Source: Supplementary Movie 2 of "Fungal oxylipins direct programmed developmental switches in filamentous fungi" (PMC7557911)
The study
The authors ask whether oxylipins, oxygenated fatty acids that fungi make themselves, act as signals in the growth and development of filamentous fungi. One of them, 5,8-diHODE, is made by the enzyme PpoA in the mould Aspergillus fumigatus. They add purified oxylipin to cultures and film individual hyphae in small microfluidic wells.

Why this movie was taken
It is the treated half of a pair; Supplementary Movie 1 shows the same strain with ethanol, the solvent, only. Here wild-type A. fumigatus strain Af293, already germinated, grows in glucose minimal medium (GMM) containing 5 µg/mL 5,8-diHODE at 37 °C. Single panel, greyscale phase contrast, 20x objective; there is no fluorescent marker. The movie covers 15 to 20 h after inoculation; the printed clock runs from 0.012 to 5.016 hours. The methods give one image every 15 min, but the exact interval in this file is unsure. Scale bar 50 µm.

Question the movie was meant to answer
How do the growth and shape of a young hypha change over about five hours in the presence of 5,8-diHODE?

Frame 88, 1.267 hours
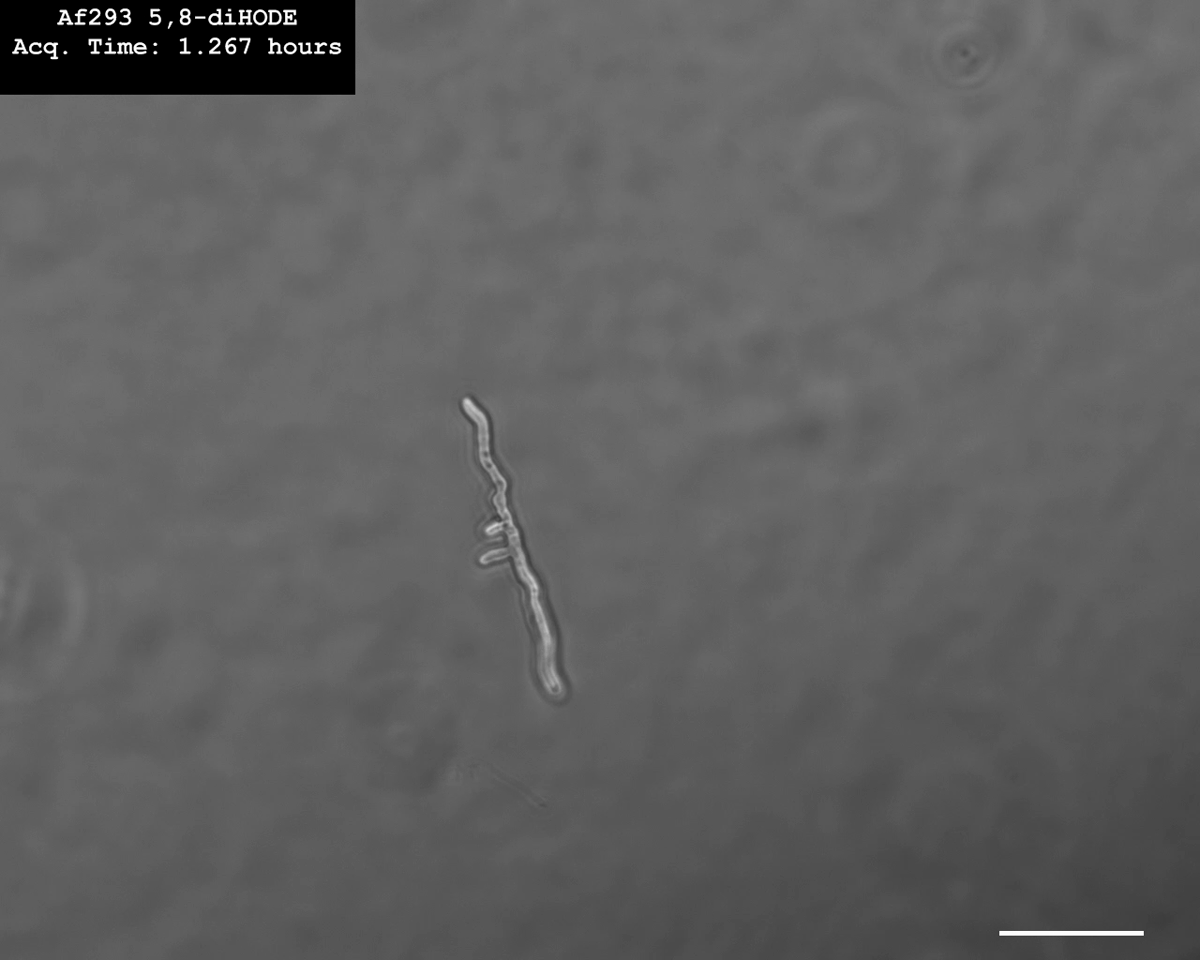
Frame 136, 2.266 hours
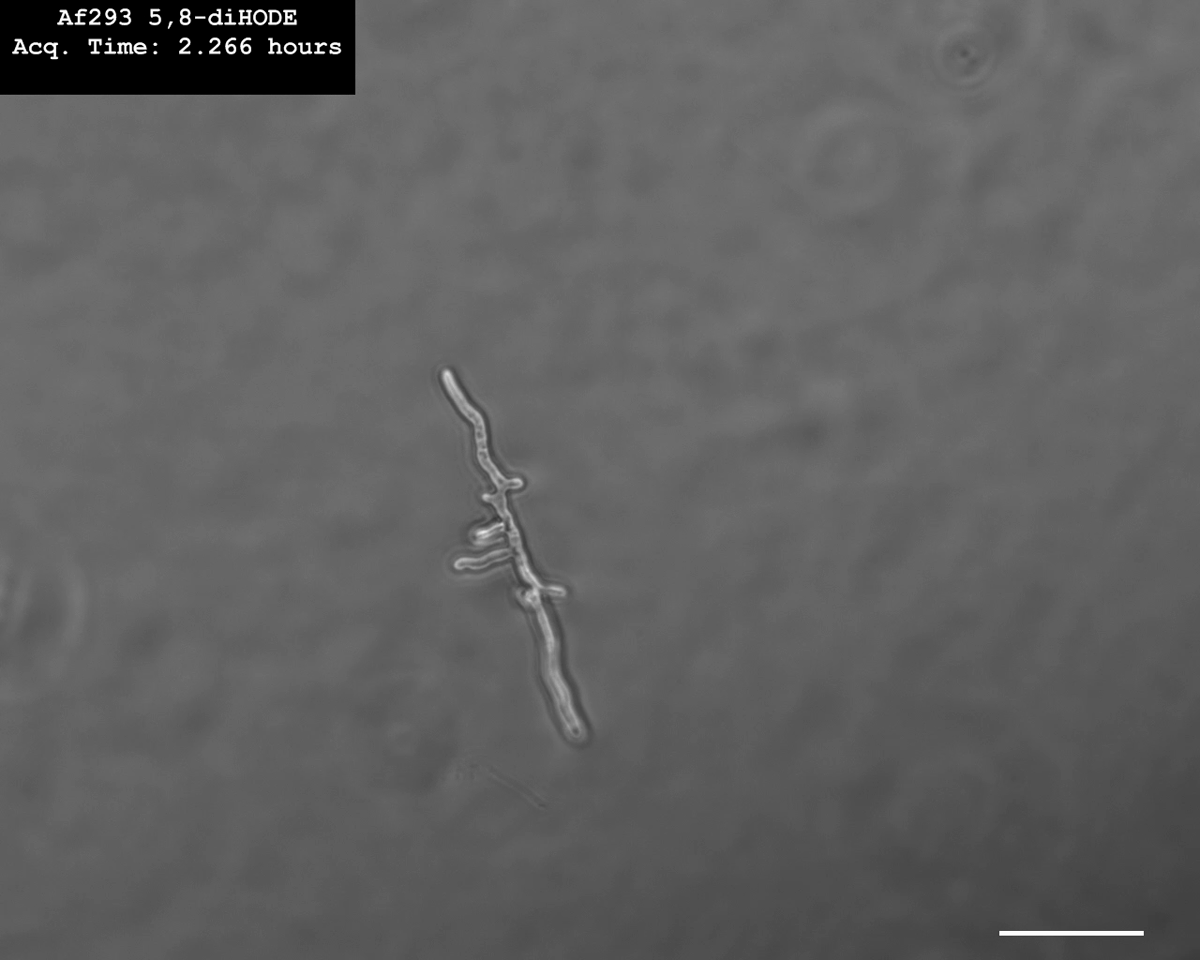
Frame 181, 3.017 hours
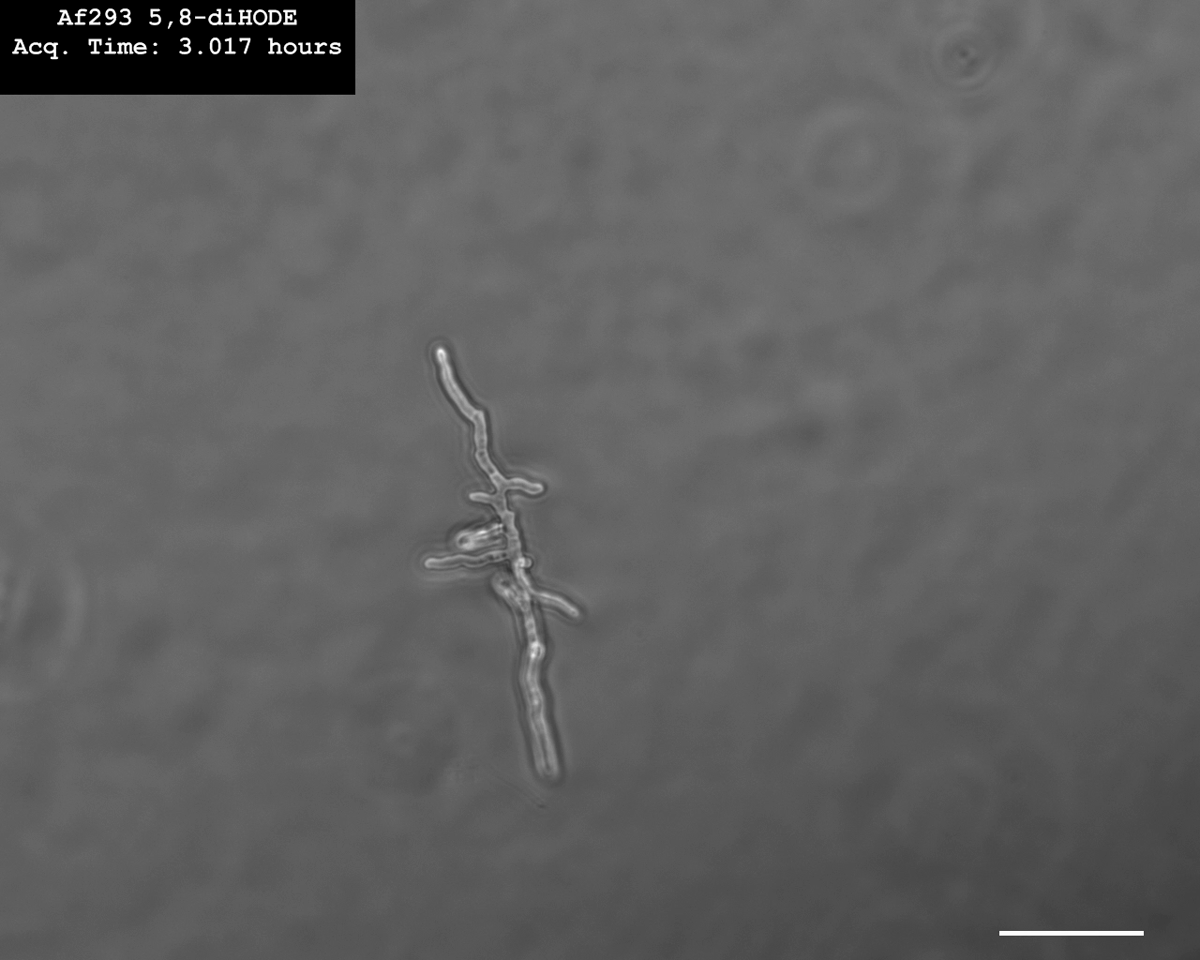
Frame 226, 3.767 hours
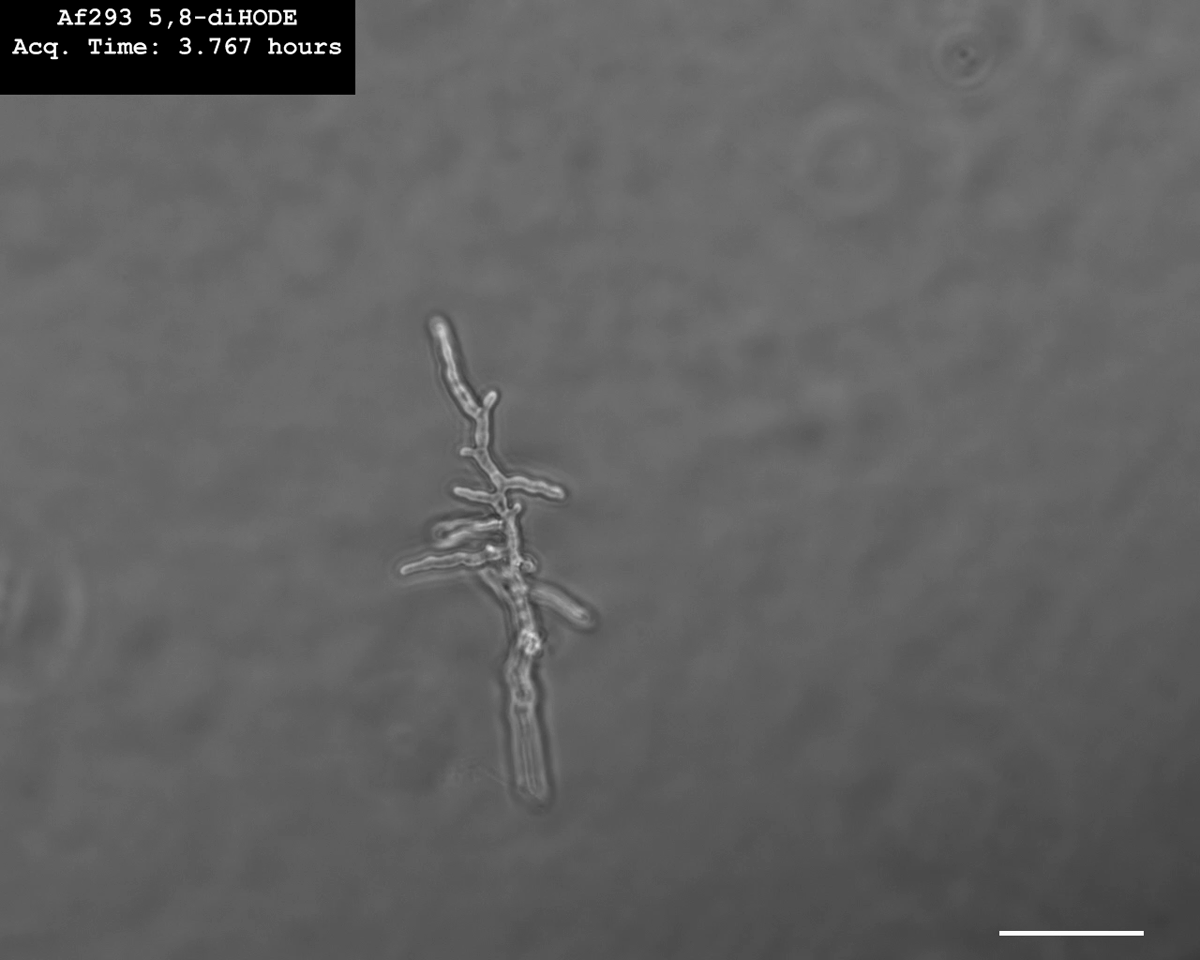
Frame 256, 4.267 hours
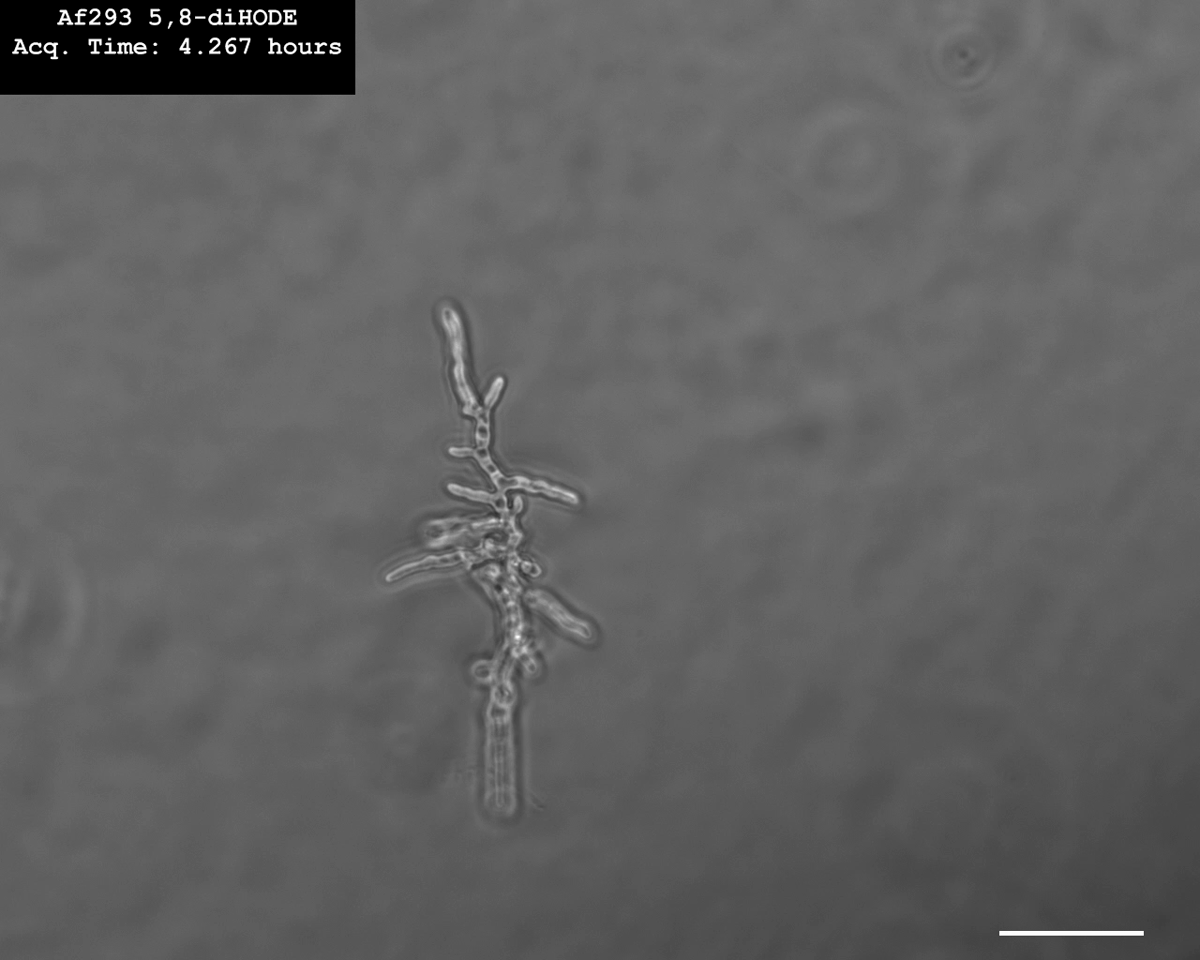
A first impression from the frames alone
Major branches tend to leave the convex side of bends, and the kink branch resumes the axis the main tip abandoned. The shorter arm's tip veers at about 1.0–1.3 h. A bud appears on the outside of that kink at 3.266 h and grows along the line of the older tube, as if the direction abandoned two hours earlier were taken up again. The outer branch at the arm's older bend and the outer branch of the longer arm's first pair also seem to leave the convex side. Possible causes are a dormant remnant of polarity proteins left when the tip steered away, curvature-sensitive septin assembly, or greater wall strain on the outer side. Convex-side emergence is known for plant lateral roots, so bending may bias branch placement here too. Opposite partners form later at some of these sites, so the bias would concern the first or stronger branch.

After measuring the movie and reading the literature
Mould branches favour the outside of bends
In five films of Aspergillus fumigatus, with and without the branching signal, 27 of 32 scored side branches came out on the outer side of a bend or slight curve already visible in the parent filament (21 of 24 where the bend was clear), but the scoring was not blind, the films show only about one colony each, and most bends did not branch.

First, what is missing: scoring was not blind, each film shows one main colony, no marker shows polarity or septins, and nobody bent a hypha. The cause is therefore untested.

A fungal hypha grows at its tip and later opens new tips along its side. The first reader suspected that branches leave the convex side of bends. The three named sites bear this out. In the treated Af293 hypha the short arm's tip veers from 0.77 h and a bud stands on the outside of that kink at 3.27 h. Traced before any bud is visible, the tube bulges toward the future branch by 0.96 µm at the kink, 1.29 at the older bend and 0.85 at the long arm's first branch. But this movie alone does not prove a rule: 8 of 11 branches are convex (p=0.23), and two later branches opposite the first left pair are concave.

The weight comes from the other films. Over five movies 27 of 32 scored branches were convex, 21 against 3 at clear bends; mean bulge 0.46 µm against 0.02 for random positions with side kept. This survives scale, lead time, jitter and resampling by arm. Wild-type ethanol controls give 8 of 10, so added 5,8-diHODE is not needed.

Evidence against deserves equal space. Cruder traces gave weaker counts, about 18 of 27 and 23 of 31, and one badly traced site was dropped. The three nsdC branches sit on nearly straight tube. A bend is not sufficient: only 14 of 83 bends matched a scored branch, a rough undercount. The second branch of this hypha, at frame 31, has almost no bend, and whether first or stronger branches carry the bias was not tested. The kink branch does not keep the abandoned axis: it starts near it, then points 25-31 degrees right while the old tube pointed 7 left.

Small outward corners stood long before they sprouted, in the control too. That fits a remnant left when the growing point swings away, but wall strain or curvature-sensing septins predict the same side, and an early bump could tug the centreline outward.

The searched text and supplements and Fig. 2, the only figure opened, do not score side against bending. The nearest paper opened reports outer-side branching of curved Streptomyces hyphae; plant lateral roots do likewise (not opened). What is left as new is a count in one mould. My searches found no such statement for a true fungus, though older literature may hold one. A blind score of many hyphae, and a polarity marker filmed through a veer, would settle it.

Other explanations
1. Curvature-sensitive protein (septin-like) or wall strain on the outer side, about 30%: same predicted side; needs a tagged marker or bent hyphae, neither available, untested. 2. Artefact: an early bud or bump pulls the centreline outward, about 20% as full cause: sign survives lead >=30 frames (24/29) and the named kinks are plain to see, but bumps present for hours could inflate weak sites. 3. Chance plus unblinded choice of sites, about 10%: position null and jitter argue against it, but the sites were chosen after seeing the frames and cruder traces gave a weaker count (about 18/27). 4. Septa set the place and bends lie near septa: would not alone set the side; untested, no septum stain. 5. Oxylipin effect: not needed, wild-type EtOH 8/10; a change in strength was not testable. 6. Memory of the abandoned axis: came out against, the branch leaves that axis by 30-40 deg.

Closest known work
Nearest opened: PMC3297577, Streptomyces: cites a reported preference for branches on the outer side of curved hyphae and models curvature-dependent splitting that leaves DivIVA foci behind. Same: outer-side rule and left-behind-focus idea. Differs: a bacterium and a protein fungi lack. What is left as new: only a count of the same rule in a true fungus (27/32 in five A. fumigatus films). PMC4762386 (not opened; abstract opening): lateral roots on the convex side of bends in Arabidopsis; multicellular, auxin. PMC6613077 (opened): Neurospora Spitzenkörper directional memory in channels; no convex-side rule in passages read. PMC12109565 (opened): directional memory and stochastic or collision branching; no side-versus-bend rule in passages read. PMC12173370 (not opened; snippet): septins at curved bases of hyphal branches, a possible mechanism.

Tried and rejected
Least-cost path tracing (about 18/27 convex) cut corners and jumped to haloes; dropped. First symmetry refinement (about 23/31) failed on parts of the EtOH, CEA10 EtOH, nsdC and CEA10 daughter traces; redone with tighter waypoints, which moved some signs toward the claim, e.g. Af293 EtOH right bend -0.39 to +0.50 and CEA10 EtOH left arm -1.64 to +0.69, and kept others against it. The Af293 EtOH left-arm trace still drifts and is kept as concave (-0.62). CEA10 daughter second site (0.00) dropped for a bad trace. Branches present at frame 1, most from spores, and out-of-focus partners (long arm, frame 121) were not scored. Bend-to-branch hit rate (14 of 83) is only a rough lower figure. Oxylipin dependence and lasting axis resumption rejected; the first-or-stronger-branch claim was not tested.

